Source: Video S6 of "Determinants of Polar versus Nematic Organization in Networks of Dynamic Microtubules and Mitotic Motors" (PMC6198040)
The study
The authors mix purified motors with tubulin in a passivated glass flow chamber, start microtubule nucleation by warming, and film how motors and microtubules arrange themselves. They vary the motor, the protein concentrations and which microtubule end grows. There are no cells.

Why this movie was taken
It tests human kinesin-14 HSET, a motor that crosslinks microtubules and walks towards their minus ends, when the usual growth asymmetry is inverted. The protein DARPin (D1)2 (2.9 µM) inhibits plus-end growth, so microtubules grow mainly at their minus ends. Tubulin (60 µM, pig brain, a small fraction labelled with CF640R) is shown in magenta; mCherry-HSET (100 nM) is shown in green. Microtubules nucleate spontaneously. Single panel, spinning disc confocal, 20x objective, 33°C. The printed clock is in min:s and runs from 03:00 to 115:30, about 2 min 15 s between frames of this file. Scale bar 100 µm.

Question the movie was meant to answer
How do HSET and microtubules become arranged over time when the minus ends are the growing ends, and where is the motor relative to the microtubules?

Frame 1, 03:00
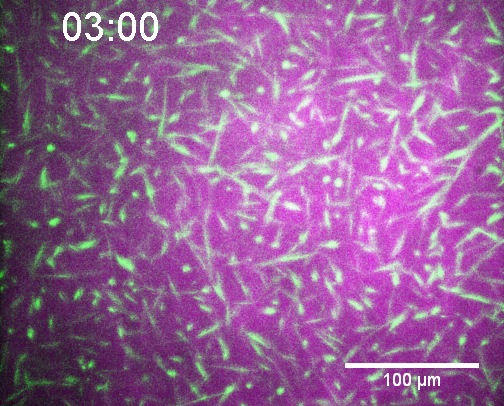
The system is a minimal self-organizing mixture of tubulin, which polymerizes into polar microtubules, and HSET, a kinesin-14. From other work, HSET has minus-end-directed motor domains and a second microtubule-binding site in its tail, so it can bundle filaments and slide antiparallel ones apart. Plus ends normally grow faster, while HSET walks toward the slower-growing minus ends, where it can collect and draw filaments into asters. Here DARPin suppresses plus-end growth, so HSET walks toward the growing end. The experiment asks whether motors can still catch and gather those ends, or whether the tips outrun them and leave HSET crosslinking filaments along their lengths.

By 3 min, microtubules have nucleated and HSET has already crosslinked many into separate small bundles. Most HSET-rich bundles are roughly 10-20 µm long and point in all directions, though a few longer ones span tens of micrometres and some meet in V- or T-shaped junctions. Many are densest in HSET in the middle and taper at the ends, and there are compact spots that may be bundles seen end-on or small clusters. Tubulin is mostly a diffuse haze, consistent with a large unpolymerized pool. No large asters or shared alignment are evident, and polarity cannot be read directly.

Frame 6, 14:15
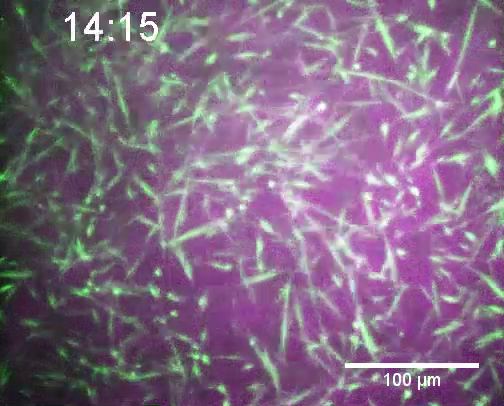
HSET is joining the separate bundles into a loose, connected network without gathering them into asters. Between 3 and about 7 min the bundles move and regroup so much that few can be followed. From about 10 min many hold their place, including a long bundle near the upper right and a V-shaped pair left of centre, so large-scale movement has slowed. Crosslinks between neighbours probably now resist further movement, though less free motor or slower growth could contribute.

Meanwhile tubulin moves from the haze into the bundles. At 03:00 bundles are bright with HSET but barely visible by tubulin; by 14:15 tubulin contrast in the network has roughly doubled while HSET contrast has not risen. Microtubules are therefore probably growing inside HSET-crosslinked bundles, adding polymer faster than motor. Haze remains, so a substantial unpolymerized pool probably persists.

More bundles now meet end to side or at V-shaped corners, and the network is denser around the centre, with sparser pockets below it. HSET still lies along most bundle lengths, with some compact spots at junctions, but no dominant focus has filaments radiating from it. This fits motors failing to accumulate at growing minus ends, though single ends are not resolved.

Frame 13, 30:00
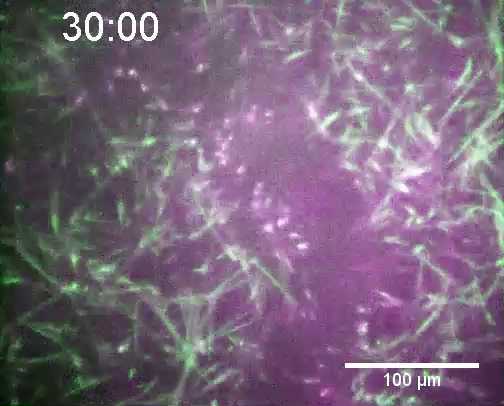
The HSET-linked network is losing its central bundles while what remains starts to flow. The central bundles thin out around 18-21 min, and by 25 min a gap up to about 100 µm wide separates two denser regions. The gap opens mostly by bundles fading in place. The junction on its upper-right border moves only about 4 µm between 21:00 and 30:00, and neighbouring regions shift a few micrometres on average, far less than the gap's width. Bundles may be dissolving, breaking, or being pulled out of the focal plane; the frames do not separate these, so a tear pulled open by tension is not established.

Small tubulin-rich spots, relatively poor in HSET, remain visible in the gap. They nearly stand still until 21:00, then move about 20-25 µm toward the lower left by 30:00, together and at 2-3 µm/min. They are therefore mobile and not stuck to the glass; connected microtubules or fluid flow could carry them. By 27:45-30:00 bundles on the right also begin to creep toward the gap.

On the lower left, several bundles now converge on an HSET-rich junction that persists from 23:15. It resembles a loose focus, but its polarity is unknown, and elsewhere HSET still lies along bundles, so minus-end gathering is not established.

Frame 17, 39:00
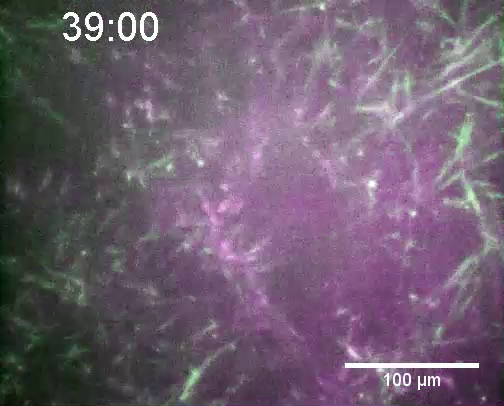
HSET and microtubules now move inward toward the gap while the short HSET bundles fade. On the right, bundles and compact bright spots travel leftward, by 11-14 µm on average and about 22 µm for one sharp spot, and the speed rises through the interval; on the upper left, material moves down and to the right. This convergence fits a contracting, crosslinked network, as HSET is known to make in other mixtures (PMC9388136), though fluid flow could carry material too. The cleared zone on the right still looks wider because bundles lose contrast there even as they approach. HSET contrast across the field falls by about a third while its average signal falls only about a tenth, so motor is probably leaving the short bundles for a more diffuse or finer array; bundles leaving focus could contribute.

The loose lower-left focus survives to 32:15. By 34:30 its arms are largely gone, leaving only a small HSET-rich remnant, so it did not mature into an aster. On the upper right, a clustered group opens into a star-like junction by 36:45, drifts leftward and weakens by 39:00. HSET still extends along its arms, so this looks like a transient crosslinked junction rather than secure minus-end gathering.

In the gap, the tubulin-rich spots are carried together into a clumpy, partly filamentous band with little HSET. Convergence explains the clustering; growth from the spots may supply the filaments.

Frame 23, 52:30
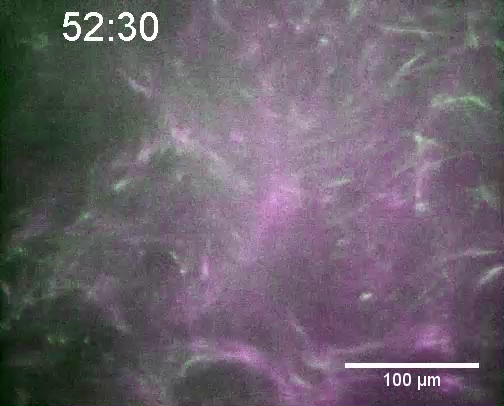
The network is converging fastest now, and in the same period short, HSET-rich bundles give way to longer, curved and locally aligned microtubule bands. The whole right side moves toward the centre at roughly 1.5-2.5 µm/min, about 23-31 µm in all, while the upper left moves down and right and the lower left hardly moves. Such unequal motion is not stage drift. It fits contraction pulled by HSET crosslinks, although fluid flow could help, and it refills the gap.

The upper-right star-like junction is carried inward and fades by about 45 min. A long bundle beside it kinks at 43:30, then parts into pieces, while neighbouring bundles form a chain with two bright nodes that persists as it travels about 30 µm with the rest.

Finer microtubule arrays become visible as the clumpy central band disperses: a peaked band forms on the left by 45:45-48:00, and another arches around a dark void about 60 µm wide near the bottom. Fine streaks also share a direction locally on the upper right. Continued polymerization, HSET sliding and compression by the inward flow could lengthen, align and bend these bands.

HSET contrast falls by another 40% with almost no change in average HSET signal, so motor is probably spreading over more polymer; simple bleaching would lower both, unless the display was rescaled. The diffuse central tubulin patch has no matching HSET focus, so it is not evidence of an aster.

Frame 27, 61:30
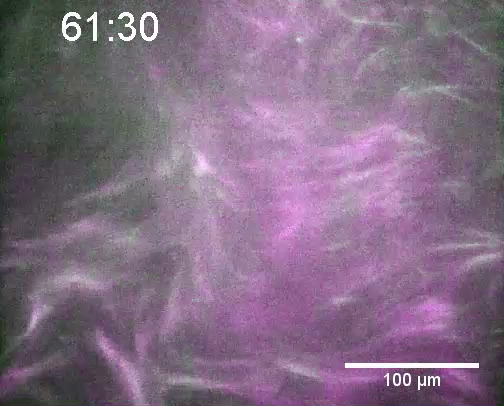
HSET and microtubules are now organizing into broad, locally parallel bands, a more nematic-like arrangement than the earlier patchwork of short bundles, as the inward motion dies down. On the right, material slows from about 2 µm/min or more at 52:30 to about 0.5 µm/min by 61:30, and the average tubulin signal rises by roughly a quarter. Compaction and polymerization could both raise it; a denser array would crowd and align microtubules and could resist further contraction.

The two-node chain dissolves between 54:45 and 59:15, so that junction was not lasting. Tubulin-rich streaks sharing one direction take its place over roughly 90 µm, while the diffuse central patch merges into this filamentous field. On the lower left, an arch about 60 µm wide sharpens from 57:00, and a thick bundle appears below it by 59:15. The void near the bottom closes as its arched border flattens.

Continued minus-end growth with HSET crosslinking and sliding could lengthen, align and buckle these bands; bundles entering focus may add to the apparent gain.

The left-hand peak condenses into a bright vertex with bands splaying from it, but tubulin and HSET brighten together there. It could be a bend or overlap rather than a motor-rich minus-end pole. Elsewhere HSET remains spread along the bundles.

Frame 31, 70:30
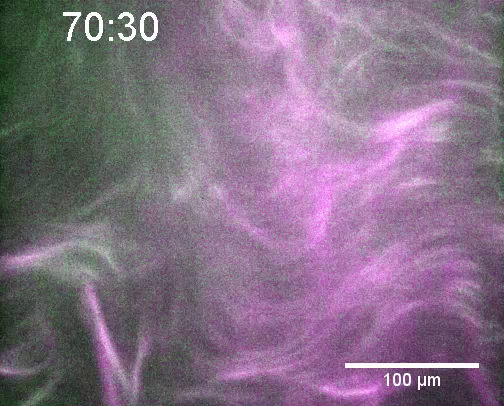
HSET and microtubules now behave as a connected, moving network of bands that lengthen, bend and part, resembling the extensile active nematics known from other motor-microtubule mixtures. On the lower left, the thick bundle straightens and its upper end advances roughly 35 µm in 9 min. The arch above it separates from its left leg by 63:45, fans out, then merges with the band above into a new curve. On the right, a tubulin-rich ridge condenses and its centre shifts about 20 µm toward the right, while a band below it kinks and finer bands curve around a dark void.

Antiparallel sliding by HSET, added to minus-end growth, probably drives the local extension, and buckling would produce the bends. The network as a whole is still converging, however: material on the left streams down and right toward this denser region at about 1.4 µm/min. Local extension and slower large-scale gathering therefore occur together. Flow or focus changes could contribute.

The left-hand bright vertex fades and splits into faint patches, so it was not a stable pole. The brightest new bends are rich in tubulin without a matching HSET focus, again favouring motor spread along microtubules over gathering at minus ends.

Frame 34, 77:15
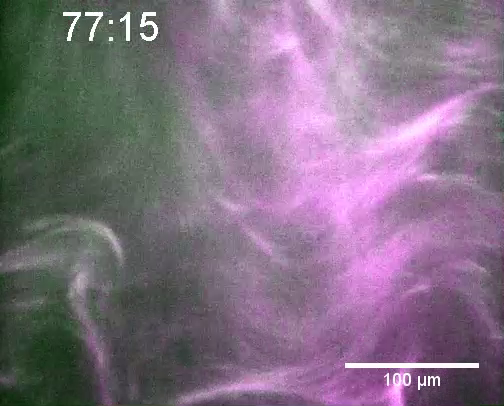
HSET and microtubules keep extending and bending as linked bands, and most landmarks can now be followed from frame to frame. On the right, the ridge lengthens from roughly 60 to 100 µm and joins a band running toward that edge. The kinked band below it broadens into a tubulin-rich fan alongside it. Growth and HSET sliding could both contribute to this, as could incorporation of neighbouring bundles: filaments left of the ridge still drift toward it at about 1 µm/min.

On the lower left, the thick bundle, straight at 70:30, loses its sharp upper tip by 75:00 and is hooked by 77:15, just beneath an arch that has curled into a crescent. Extension against surrounding crosslinked material would buckle it this way, though flow or tilting out of focus is possible. The bundle's side branch fades.

In the ridge, HSET and tubulin brighten together along its length, with no motor-rich point at an end, so lateral crosslinking still fits better than pole formation. Diffuse HSET signal at upper left, where few filaments are visible, may be unbound or out-of-focus motor.

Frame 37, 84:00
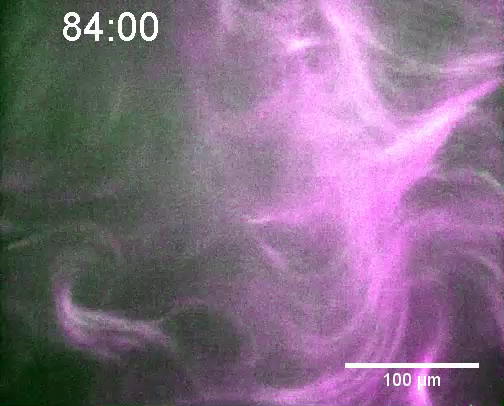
HSET and microtubules are condensing into a branched, continuous tract while bundles elsewhere keep folding. On the right, the fan below the ridge narrows into a dense stem between 79:30 and 84:00, and a band descending from the top brightens and joins the ridge. Together they form a Y-shaped tract spanning at least 200 µm, its stem splaying below into parallel, curved streaks. HSET crosslinking probably draws neighbouring bundles together side by side, while sliding and growth could supply length; material entering focus may add to the brightening.

Three aligned arms meeting resemble a trefoil defect in a nematic more than an aster. Tubulin reaches the display ceiling at the junction, so polymer density cannot be compared there. HSET stays below that limit: it is strongest as a line along the ridge and forms no spot at the junction.

On the lower left, the hooked bundle folds further: its lower leg fades, and by 84:00 an L-shaped bundle has a limb running roughly 75 µm toward the centre. This supports buckling, though flow could also swing it. The arch above fades.

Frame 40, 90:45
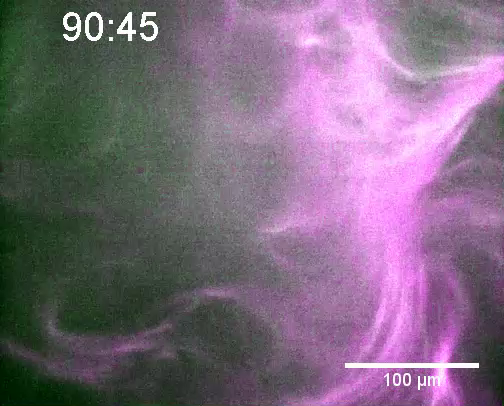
HSET and microtubules are drawing more bundles into the branched tract, while bands elsewhere stretch into longer waves. In the stem, the splayed streaks gather into steep, parallel cables, consistent with HSET zippering neighbours together side by side. The stem, the bright bundle beside it and the pointed bundle to its left all shift roughly 12-18 µm rightward, so flow or network-wide pulling probably carries them together.

Above, the separate band at upper right joins the ridge by 88:30 and sharpens into a taut-looking curve linking the upper and right arms. The notch between them fills, while small voids open inside the tract. The trefoil defect suggested earlier is therefore less certain; this may be overlapping bundles merging.

On the lower left, the L-shaped bundle's upright limb fades as its other limb curves upward and connects with an arch, forming an S-shaped band about 150 µm long. Sliding plus minus-end growth could extend and buckle it. HSET still follows the bands without distinct foci.

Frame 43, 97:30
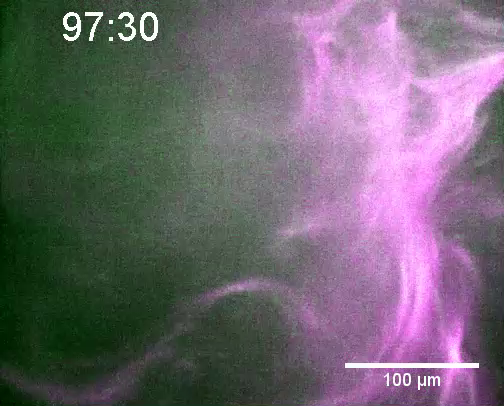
HSET and microtubules are coarsening the broad tract into fewer, denser cables. Around the stem, the diffuse flanks clear and the outer cables draw in, so it narrows by roughly a fifth to a quarter and its two bright cables run closer to upright. This fits continued side-by-side zippering by HSET, with denser bundles leaving depleted space between them.

The upper part opens into strands. A thin column separates on its left by 95:15, and a void roughly 20 by 35 µm lies between the upper and right arms by 97:30. The small void seen there at 90:45 has closed, so these gaps are remodelled, and the tract now looks more like a cable meshwork than one trefoil defect.

The stem, its neighbouring bundle and the pointed bundle drift another 8-15 µm rightward. On the lower left, the hook fades and the S-band relaxes into a longer wave whose crest moves about 25 µm right; pulling, extension or flow could do this. HSET follows the cables along their lengths. One compact HSET-bright node appears where the side bundle narrows at the lower edge, at 95:15 only slightly brighter than the stem, so it could be overlapping bundles and is not clear evidence of a minus-end pole.

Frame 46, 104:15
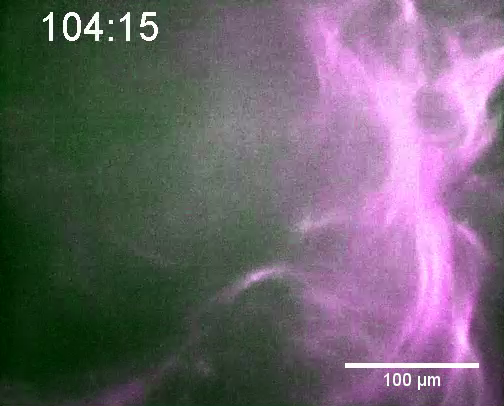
HSET and microtubules keep consolidating the tract into denser cables around a widening hole. By 102:00 the thin column at upper left, which had looked detached, is linked to the trunk by a slanting arm, so the split reported at 97:30 did not last. The former upper arm thins, while the trunk's left flank clears and it condenses into a more upright column. HSET probably zippers neighbouring bundles sideways, drawing polymer out of the spaces between. The void becomes rounder and widens from roughly 24 to 35 µm, with bundles curving around its rim.

The stem, void, pointed bundle and S-band crest all move about 15 µm rightward. Such similar displacement fits bulk flow or network-wide pulling better than local sliding. The S-band's lower-left portion fades, while fine strands appear between its crest and the stem, through extension, recruitment or entry into focus.

HSET still follows the bundles. The small node beside the stem's base persists but stays about as bright in HSET as the stem itself. In the brightest trunk only tubulin is at the display limit; HSET is not, and it forms no spot there.

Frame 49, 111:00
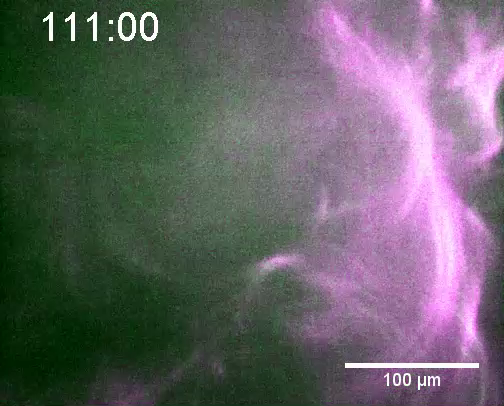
HSET and microtubules are condensing the branched tract into one long, curved cable while its right-hand arm comes loose. Around mid-trunk the tract narrows from roughly 45 to 27 µm as its flanks clear, and the slanting upper-left arm now runs smoothly into the stem. This fits continued zippering by HSET, although bundles leaving focus could also thin the edges.

The bridges beneath the void weaken by 106:30, and by 111:00 the right arm ends in a hook with only a faint link to the trunk. The ring-like void has become an open gap, so its rounded rim was temporary. Tension from condensing bundles probably parted the weak bridges.

The stem, pointed bundle and S-band crest move about 12 µm rightward, but the bundle beside the stem moves only about half as far, so uniform flow cannot explain everything. The pointed bundle's tip swings upward and the S-band's left leg fades. HSET still follows the cable's length without a distinct end focus.

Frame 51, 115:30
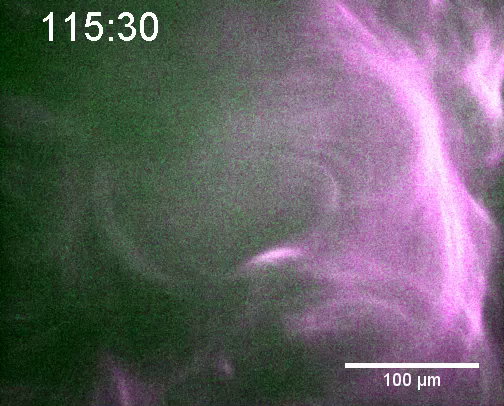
HSET and microtubules end the movie as a long, curved cable flanked by bending bands, a nematic-like network rather than asters. The short branch on the cable's left side merges into it by 115:30, and the side bundle on its right closes against the stem's base, both consistent with continued zippering by HSET. The node at that base dims, so it too was not a growing pole. The detached right arm loses its hook as it shifts toward the edge, so it has not reconnected.

The pointed bundle relaxes into a smooth arc after 113:15, and the S-band crest flattens into a bright, lens-shaped band. Faint curved bands now partly outline an oval about 170 µm wide, probably as extension bends aligned bundles, although focus changes may reveal them. The cable moves 6-8 µm rightward while the crest barely moves, again arguing against uniform flow.

HSET, which is below the display limit even where tubulin is not, forms a continuous line along the cable without end foci. This fits motors failing to gather growing minus ends, though polarity and enrichment at single unresolved ends cannot be read.

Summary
In this cell-free mixture, tubulin supplies growing polar microtubules, and HSET crosslinks them and walks toward their minus ends, which DARPin makes the main growing ends. At 03:00, HSET already joins microtubules into short bundles pointing in all directions. By 14:15 these form a loose network and tubulin contrast in it has about doubled. From about 18 to 25 min central bundles fade in place, leaving a gap. From about 27 min the network converges on this gap, fastest near 40-52 min, when the right side moves inward at about 1.5-2.5 µm/min; a loose focus and a star-like junction appear but dissolve.

From about 45 min, longer, curved and locally parallel bands replace the short bundles, and the inward motion dies down by about 60 min on the right. Until about 84 min bands lengthen, kink and fold, probably because minus-end growth and HSET sliding extend crosslinked bundles until they buckle. From 84 min, HSET probably zippers neighbouring bundles sideways: a branched tract coarsens, opens a temporary void, loses its right arm by 111:00 and ends at 115:30 as one long cable flanked by bending bands. Flow and focus changes probably contribute to some movements.

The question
Partly answered. The arrangement is clear: HSET and microtubules form an extended, nematic-like network of bundles and bands, with no lasting asters (61:30, 77:15, 97:30, 115:30). HSET lies along bundle lengths from 03:00 onward. The focus-like structures on the lower left (30:00) and upper right (36:45) lose their arms within minutes, and a small node beside the stem (95:15-111:00) is scarcely brighter in HSET than the stem. Nothing resembles the motor-bright aster cores in a low-tubulin kinesin-5 movie from the same study. Late in the movie only tubulin reaches the display limit, so saturation does not hide HSET foci.

This fits motors failing to gather growing minus ends. In other work without DARPin, HSET alone contracted microtubules or formed minus-end asters (PMC9388136), but tubulin concentration and microtubule stabilization differed. Single ends and polarity are unresolved here, "nematic" is inferred from alignment without measuring mixed polarity, and I found no matched DARPin-free HSET movie, so growth asymmetry cannot be shown to be the cause.

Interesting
1. The network contracts before it aligns (about 27-57 min). HSET still pulls material inward without making an aster, and alignment emerges as convergence slows. The inward motion is measured; whether motor contraction or fluid flow drives it is not. Tracer beads, z-stacks and laser cuts would separate them.

2. HSET leaves the short bundles: its contrast falls more than fourfold from 03:00 to 52:30 while its average signal stays nearly constant, and tubulin dominates the bands by 77:15. A fixed motor pool may be shared among more polymer. Steady average signal argues against simple bleaching, but defocus or display scaling could contribute. Calibrated intensities, HSET titration and FRAP would test this.

3. Bands coarsen into one cable (84-115 min) rather than continually breaking and reforming. Crosslinking may come to outweigh sliding as growth slows or ATP runs down; depletion attraction, if crowders are present, is another possibility. I am moderately sure of the coarsening and unsure of the cause. Replenishing ATP, tracking marked microtubules and comparing a tail-deleted HSET would help.

